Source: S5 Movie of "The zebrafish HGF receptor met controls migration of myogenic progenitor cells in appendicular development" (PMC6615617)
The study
The authors use CRISPR/Cas9 to make zebrafish with a frameshift mutation in met, which encodes a cell-surface receptor, and ask what the gene does in migratory muscle progenitor cells (MMPs). From earlier work, these cells leave the anteriormost somites and form muscle elsewhere, including in the pectoral fins.

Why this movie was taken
It follows MMPs live in a met-/- mutant embryo, for comparison with a separate movie of a wild-type sibling. Green is the transgenic reporter pax3a:EGFP, used as a marker of MMPs; the paper does not say that every green cell is an MMP. Single panel, one embryo, sedated and mounted in agarose. Filmed from the 26-somite stage (about 24 h after fertilization) to 48 h, with a z-stack every 45 min; 32 frames. No clock, scale bar or labels are visible in the frames supplied. The view is probably lateral, as in the paper's matching still images, but this is not stated for the movie.

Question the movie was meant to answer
Without working met, how do the pax3a:EGFP-positive cells move, and how do any groups they form change over time?

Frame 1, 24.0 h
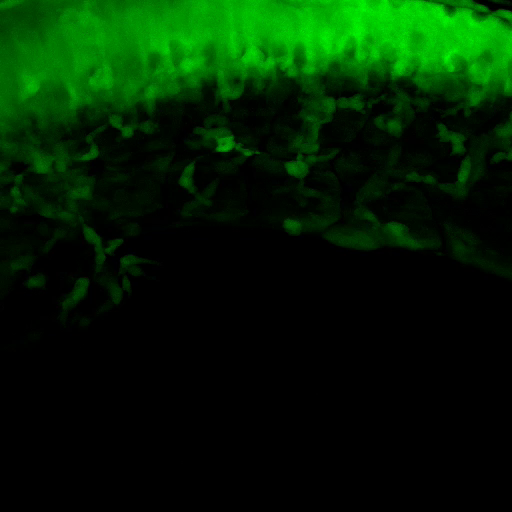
This embryo is at the stage when the anterior somites normally release muscle progenitors. From other work, MMPs leave the ventral edge of these somites and travel to sites such as the pectoral fin bud. In mouse, HGF secreted along the route activates Met, a receptor tyrosine kinase, and drives progenitors to detach and migrate; without Met, limb muscle fails to form. Here met is disrupted, so the movie tests whether progenitors still leave, stay together and reach their targets.

The pax3a reporter is not exclusive to MMPs. The intense dorsal band is probably the neural tube, where pax3a is normally active. The branched cells scattered over the somites are probably mostly neural crest, including pigment-cell precursors, while weaker signal outlines somitic tissue, with brighter, elongated patches along its ventral margin. The dark region below is probably yolk.

Already, at what is probably the anterior end of the trunk, about ten EGFP-positive cells lie ventral to the somites. Several are spindle-shaped with thin processes, as motile cells often are, and they are loosely spaced rather than packed into a cohesive group. They could be MMPs that left without Met or crest cells passing through; one frame cannot distinguish these or show movement.

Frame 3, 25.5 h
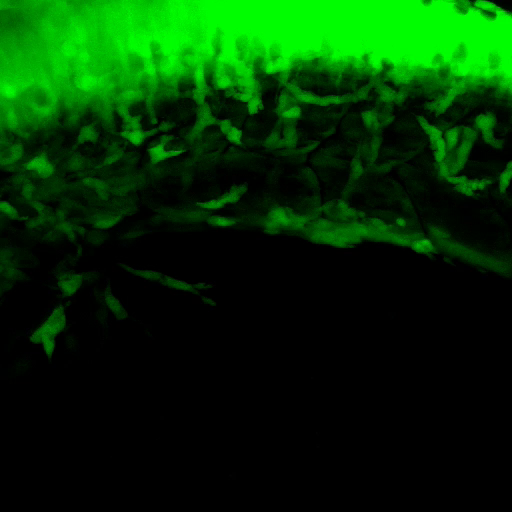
The EGFP-positive cells ventral to the anterior somites are actively motile without working Met, and they move apart singly. The cell nearest the trunk somites extends tailward over the probable yolk: its rear stays almost in place while its front lengthens steadily and ends in a fork, so it is stretching more than travelling; by 25.5 h a notch in its middle leaves open that it is two cells in line. A neighbour heading ventrally and toward the head stretches at 24.8 h into two bodies joined by a thin bridge, and at 25.5 h these lie apart, the leading one compact with a forked front. Either two touching cells part or one has divided; neither is certain. The wild-type sibling has similar scattered cells here at this age, so they need no loss of Met to explain them and may well be neural crest.

Along the ventral somite margin, the likelier MMP source, EGFP patches become brighter and more continuous but stay against the somites; no group has clearly detached. The neural tube brightens too, so this is probably partly general reporter accumulation. Over the somites, the branched crest-like cells keep changing shape and position.

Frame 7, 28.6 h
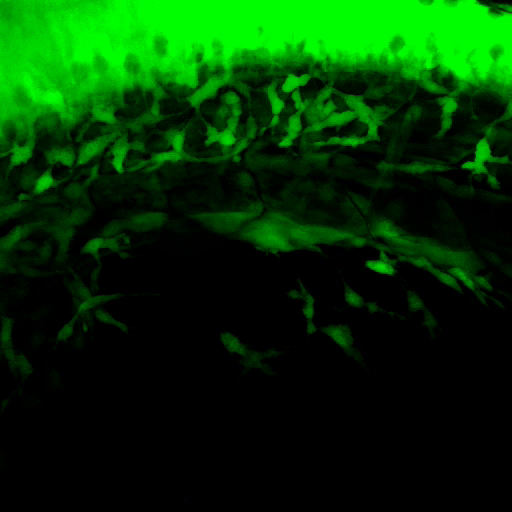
Single cells now appear in the space ventral to the trunk somites, so working Met is not needed for EGFP-positive cells to enter it. From 26.3 h, a few cells sit just beyond the ventral somite margin. One stretches ventrally with a long trailing process, and by 28.6 h several lie apart over the probable yolk. The tailward cell, earlier mostly stretching, has since withdrawn its rear and crawled tailward and ventrally, ending compact behind a forked front.

A branched, crest-like cell descends over a somite boundary and reaches the ventral margin by 27.1 h; a bright cell then lies just beyond it, possibly the same one. At least some of these cells are therefore probably crest using a somite route, and the wild-type sibling scatters similar cells over its yolk. Others could be progenitors detaching singly.

The broad EGFP-positive patches along the margin, the likelier MMP source, stay attached and widen in one segment; no cohesive group leaves them. This is not yet a sign of failed delamination, because the sibling's patches are also still attached at this age, though their lower edge is already drawn into oblique streaks.

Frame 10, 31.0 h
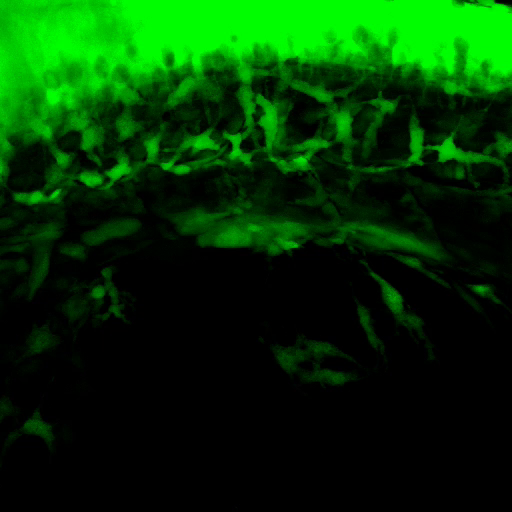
Cells that had entered the space below the trunk singly are now meeting, so dispersal without Met is not simply one-way. The tailward cell and a descending neighbour come together, and by 31.0 h a third cell, which had first gone tailward, has turned back to join them, leaving a loose, gapped cluster over the probable yolk. Adhesion, chance contact or a shared local attractant could explain this. The 25.5 h reading of diverging individuals therefore no longer holds for all cells.

Behind them, the bright cell beneath the margin stretches ventrally and keeps a thin trailing process, so recruitment looks one cell at a time. Over the somites, crest-like cells line up in dorsoventral columns reaching mid-somite level; at 30.2 h one sends a beaded extension toward the ventral margin. That again supports crest as one source of the ventral cells.

The broad marginal patches remain in place, their small headward displacement matching the trunk's own drift. No cohesive group visibly leaves them.

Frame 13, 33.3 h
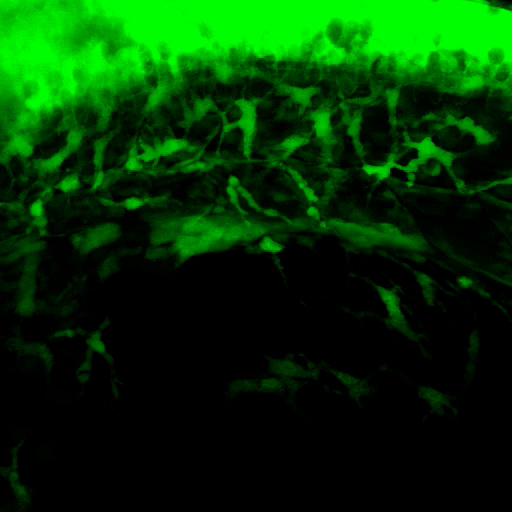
Probable neural crest cells are now crossing the ventral half of the somites, strengthening crest as a source of the cells below. One leaves the mid-somite row, extends a forked front and then withdraws the process linking it to the row, so its body advances. By 33.3 h a beaded neighbour reaches the ventral margin. Under that margin, a bright cell sends a long, thin process over the yolk while its body stays put and rounds, a lead process preceding any translocation.

The cluster below briefly tightens, then strings out along the head–tail axis; a later descending cell passes tailward of it instead of joining. Contacts here look weak and transient, more like crest mesenchyme than a cohesive muscle-progenitor group, and the wild-type sibling's yolk cells are equally scattered.

The broad marginal patches mostly drift with the trunk. The largest gains only a slight ventral corner at its headward end. In the filmed sibling of this age, the corresponding patch already bears a compact, lobed outgrowth of rounded cells, first seen at about 31 h. This mutant is therefore behind, consistent with delayed delamination without Met, although one embryo of each kind cannot exclude a staging difference.

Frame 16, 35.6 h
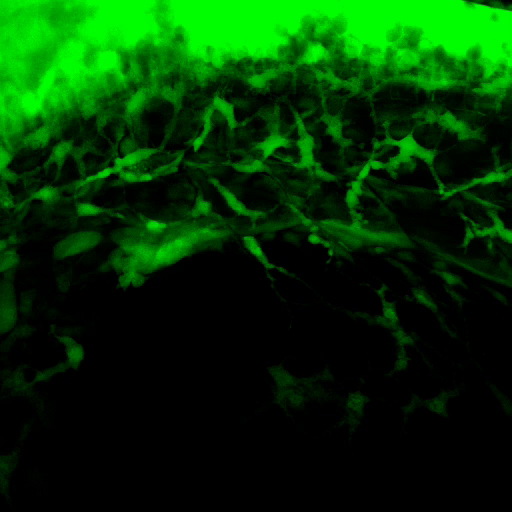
The likelier MMP source now changes shape: the largest marginal patch pushes its headward, ventral corner outward. The corner advances over successive frames and outpaces the trunk's drift, ending by 35.6 h in several small, rounded lobes. Progenitors can therefore begin to extend as a group without Met. The lobes remain continuous with the patch, so this is not yet delamination. The wild-type sibling made similar lobes by about 31.5 h, so the likeliest reading is the normal outgrowth starting about four hours late; passive folding of the margin is less likely. Nearer the head, a separate elongated EGFP-positive mass also lengthens ventrally as it drifts out of view.

Tailward of the patch, the beaded, probable crest cell strings bright beads down to the margin and apparently just beyond it, though overlap in depth could give the same picture. The bright cell nearby stretches its body into its branched lead process while its rear stays at the margin, so translocation is starting. Cells over the yolk remain separately spaced, with their earlier string more open, supporting weak, transient contacts.

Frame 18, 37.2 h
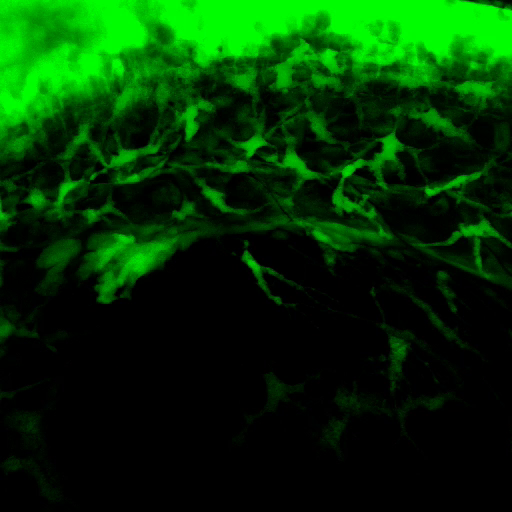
The largest marginal patch, the likelier MMP source, is now resolving into elongated cells or cell bundles that advance together without Met. Its lobes lengthen into closely packed, roughly parallel fingers, and the leading tip moves ventrally beyond what the trunk's headward drift explains. This makes simple widening or passive folding less likely and favours delayed, collective outgrowth. The patch still joins the somite margin at its dorsal, tailward end, so detachment is not shown. Below the smaller patch nearer the head, a faint ventral extension becomes broader and clearer, perhaps a similar response.

Under the margin, the bright single cell narrows at its rear, leaving a small bead, as its body fills one lead branch: translocation begun at 35.6 h continues. The probable crest cell whose beads had reached the margin gathers instead into a smooth, elongated body that turns tailward along the next marginal patch, so it follows the margin rather than clearly entering the ventral space; a short, dim lobe lies below it.

Over the yolk, one cell gathers its body ventrally behind a thin trailing process, while cells farther ventral touch through extensions, again forming a loose network.

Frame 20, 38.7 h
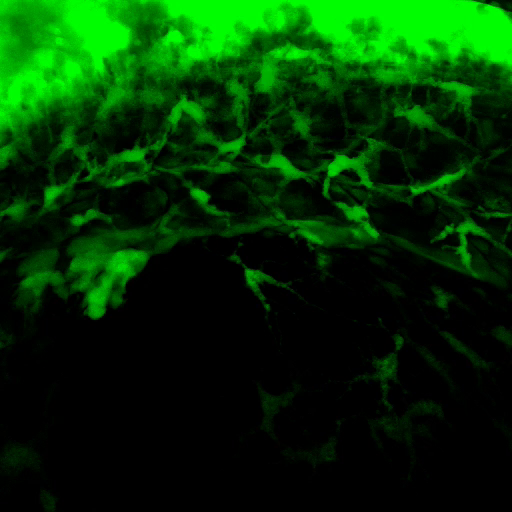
The two likelier MMP sources now extend as compact groups without Met, and the larger begins to draw in its rear. Its fingers thicken and the rounded leading tip moves farther ventrally, while the tailward end, which had tapered along the somite margin, shortens into a rounded edge. The brightest cells now stand out from a dimmer band that still joins them to the somite. This looks like a cohesive group starting to separate, probably with adhesion holding its members together, but detachment is incomplete. The smaller patch nearer the head turns its faint extension into brighter ventral lobes, supporting a similar response there.

The single cell under the margin behaves differently: its body gathers at the fork of its lead process, while a thin, beaded rear process lengthens behind it. Over a nearby somite, a probable crest cell draws its body down to the ventral margin as its link to a mid-somite neighbour is lost from view. Cells over the yolk stay loosely spaced, still remodelling fine processes.

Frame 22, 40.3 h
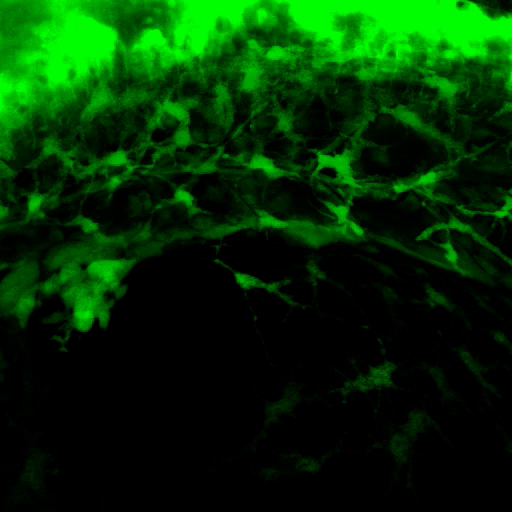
The larger likely MMP group keeps advancing slowly without Met as its fingers resolve into shorter, rounded lobes, probably individual cells, with dark gaps between them. It has still not come free: the brightest lobes remain joined dorsally to the dimmer somitic band. The wild-type sibling's group also consists of rounded cells with dark gaps, so this texture alone does not mean adhesion is failing; the sibling's group is larger and already much farther ventral. By 40.3 h a thin, branched structure lies just ahead of the tip, either a leading-edge protrusion or a small separate cell. The smaller patch nearer the head broadens and tapers to a ventral point, so the response is not confined to one segment.

The single cell under the margin resolves its fork: the tailward branch thickens while the ventral one thins to a beaded thread, suggesting competition between protrusions. Over the somite nearest the larger group, a probable crest cell extends a process toward the margin, then shifts its body along it.

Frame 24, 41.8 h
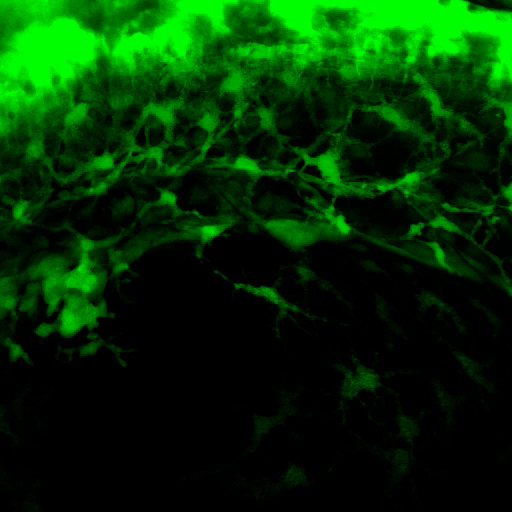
The likelier MMP group barely advances, while small branched cells become distinct around it. The structure ahead of its tip widens into a thin, beaded web, then by 41.8 h resolves into a small cell body with branched processes. A second forked cell lies ventral to the smaller patch, and a third, with fine curved processes, appears at the group's tailward, dorsal edge. None is seen leaving the group. They could be progenitors losing adhesion, but the wild-type sibling has had a similar branched cell beside its headward strand and compact group, so crest or other mesenchyme is at least as likely. The clearer difference is in the group itself: at this age its bright area is about half that of the sibling's, which is losing its link to the somites.

At the group's dorsal edge, a probable crest cell descends and its process meets the group; that contact could be overlap in depth. A bright cell on the margin, apparently shifted headward faster than the drift, reaches the single cell's trailing process, perhaps following its path.

That single cell resolves its fork for now: its body fills the tailward branch while most of the ventral thread disappears and short fine processes emerge.

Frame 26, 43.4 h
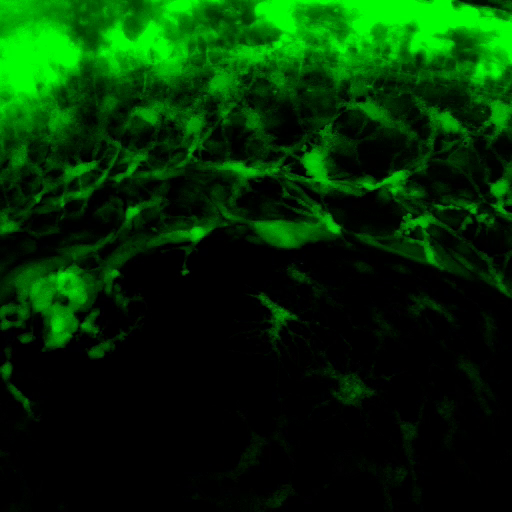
The likelier MMP group stays close to the somites without Met, while the branched cells around it move independently. The forked cell below the smaller patch stretches and advances ventrally into a thin, segmented strand, possibly two cells in file. The small cell ahead of the larger group turns compact and holds its place, extending a branched process tailward while the group drifts headward, so a gap opens. At the group's tailward edge, the third cell draws out into a tangle of fine processes. These may be loosening progenitors, but such cells also accompany the wild-type sibling's compact group, so they are not by themselves evidence of weak cohesion. The group's tip advances only slightly; its lobes now ring dark gaps, and a dim band still joins it to the somite, whereas the sibling's group has cleared the somites by this age. The descending crest-like cell loses its dorsal stalk, probably having pulled its body against the group.

The single cell below the margin releases its rear contact, shortens and spreads a ventral fan of filaments. The marginal cell that had met its trailing process only drifts, keeping a short, beaded process.

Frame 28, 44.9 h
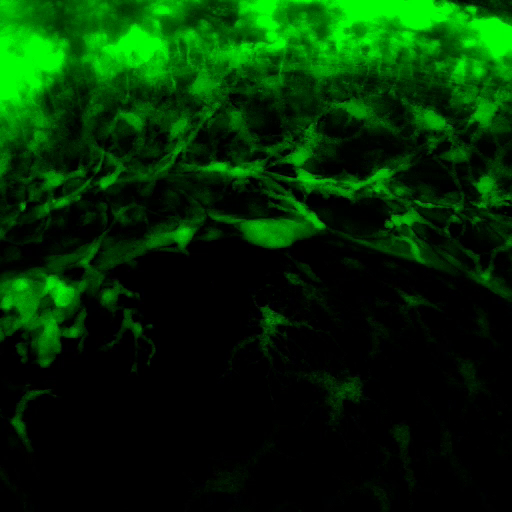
Without Met, the likelier MMP group keeps advancing slowly: its tip lengthens ventrally over both intervals, faster than in the previous one, partly as the group drifts along the curved margin. Its dorsal side still meets the somitic band. Beside it, the tangle of processes resolves into a rounded body with short branches. A crest-like process now crosses the margin nearby, so crest origin remains possible for the cells around the group.

The small cell ahead moves its body tailward and dorsally along its branched process, against the trunk's drift, then spreads several ventral branches. The strand nearer the head gathers into one elongated body farther ventrally, then extends a tailward arm, favouring one stretched cell over two in file. It is tempting to blame this turning on missing HGF guidance, but in the wild-type sibling of this age a branched cell also moves tailward from the ventral tip of its group. Tailward movement around the group is therefore probably normal for these cells.

The single cell below the margin converts its fan into longer, opposed branches with little net travel, and the crest-like marginal cell withdraws its ventral probe.

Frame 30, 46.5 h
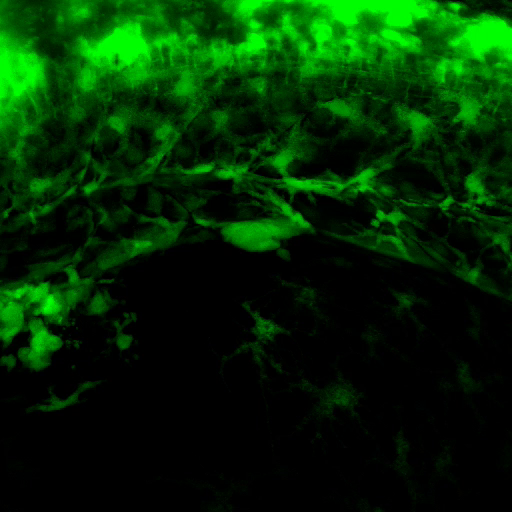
Without Met, the likelier MMP group rearranges more than it advances. Its long fingers shorten into rounded lobes, one small lobe lies apart at its front, and its tip gains little ventral ground. Fine EGFP-positive granules now lie beside it, probably fragments of retracted processes or of a dying cell. The small branched cell tailward of the group also loses its long branches: its body first shifts dorsally and tailward, then rounds up among scattered beads. This could be retraction leaving membrane fragments behind, or early cell death; rounding alone cannot decide.

The strand-like cell nearer the head swings from a ventral heading to a tailward one and carries its body along its new arm, against the trunk's drift. Branched cells also lie tailward of the compact group in the wild-type sibling at this age, so it is probably taking a normal route rather than wandering.

The crest-like process crossing the margin gains a bright body at its ventral end, which then bends toward the group, strengthening crest entry there. A smooth marginal patch farther tailward buds a small ventral lobe but otherwise stays compact, whereas its counterpart in the sibling has already grown into a long oblique plate. The branched single cell only rearranges its processes.

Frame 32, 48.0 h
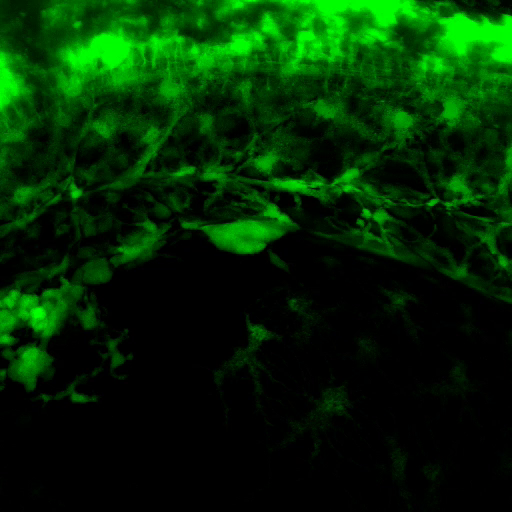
By 48 h, the likelier MMP group has gained ventral ground but still has not left as one unit without Met. Its front lobes gather into a lumpy mass beyond a partial gap, while the dim somitic band behind breaks into a rounded body and a ragged patch. Its connection to the somite may be failing piecemeal, through separation or rounding of individual members. The wild-type sibling's group at 48 h is a larger, compact mass, clearly separated from the somites.

The small rounded cell throws out a long ventral process, loses it, then spreads short branches from a body shifted ventrally, so it is alive and motile. The strand-like cell branches several ways, and its dorsal arm nearly reaches this cell. The sibling has a similar pair of branched cells tailward of its group.

The tailward patch's small lobe stretches into a spindle on a thin neck, probably one cell separating, though a crest cell emerging there remains possible. Overall, cells lacking Met stay motile, but the marginal groups extend late, and the main one is small and partly divided; these features, not the scattered branched cells, distinguish this embryo from the sibling.

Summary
In mouse, HGF released along the route activates Met on muscle progenitors, which detach from the somites and migrate; without either gene the ventral dermomyotome fails to de-epithelialize (PMC6004694). In this met mutant, two pax3a:EGFP-positive populations behave differently. From 24 to 33 h, single, branched cells crawl ventral to the somites and over the probable yolk, making brief contacts. Many are probably neural crest, since similar cells descend over the somites and the wild-type sibling has them too. Meanwhile, the marginal patches that are the likelier progenitor source stay attached.

The largest patch forms a ventral corner by 33.3 h, lobes by 35.6 h and parallel fingers by 37.2 h, then a compact group at 38.7 h that resolves into rounded lobes. From about 40 h small branched cells lie around it. By 48 h it is a lumpy, partly divided mass that has advanced ventrally but remains close to the somites, its somitic connection breaking up. A more tailward patch stays largely in place, with one spindle-shaped cell beneath it.

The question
Without working Met, EGFP-positive cells remain motile, and the likelier progenitors still push out from the somite margin as a group, but late, in smaller number and without a clear departure as one unit. In the filmed sibling the corresponding group has lobes by about 31.5 h, roughly four hours earlier, clears the somites by about 42 h and is compact at 48 h. Near 45 h the mutant group's bright area is about half the sibling's, a rough measure because it depends on brightness. From its position and later form, the sibling's group is probably pectoral-fin muscle.

The scattered branched cells are not a mutant feature: similar ones surround the sibling's group and also move tailward, so they do not show fraying or lost guidance. One embryo of each genotype cannot separate Met loss from staging differences. The reporter cannot separate progenitors from crest, and headward drift carries the group toward the edge of view.

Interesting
1. The largest patch begins collective outgrowth despite the met mutation (35.6–38.7 h), and in the later movie of a mutant, from 48 h, a small group does come free of the somites. Met may therefore control timing and number more than the ability to leave; residual or maternal Met is an alternative. I am fairly sure of the outgrowth, unsure of the cause. Test with maternal-zygotic mutants, a Met inhibitor and a lbx marker for progenitors.

2. The tailward marginal patch stays smooth and compact to 48 h, with only a small bud, while the sibling's counterpart has grown into a long oblique plate. In the later mutant movie this patch does extend, so it is probably delayed rather than fated to stay. It may form body-wall muscle, so Met may set the pace of more than fin muscle. The difference is clear; its meaning is a guess. Photoconvert each patch and stain later for myosin.

3. Cells over the yolk become more stellate and dimmer between 31.0 and 48.0 h, and the sibling's do so too, so this is probably independent of Met. They may be crest cells becoming pigment cells: zebrafish pax3a mutants form xanthophores late (PMC10617610). Greater depth or bleaching could also dim them. My confidence is low. Test with sox10 lineage tracing, pigment-cell markers and a constitutive fluorescent reference.

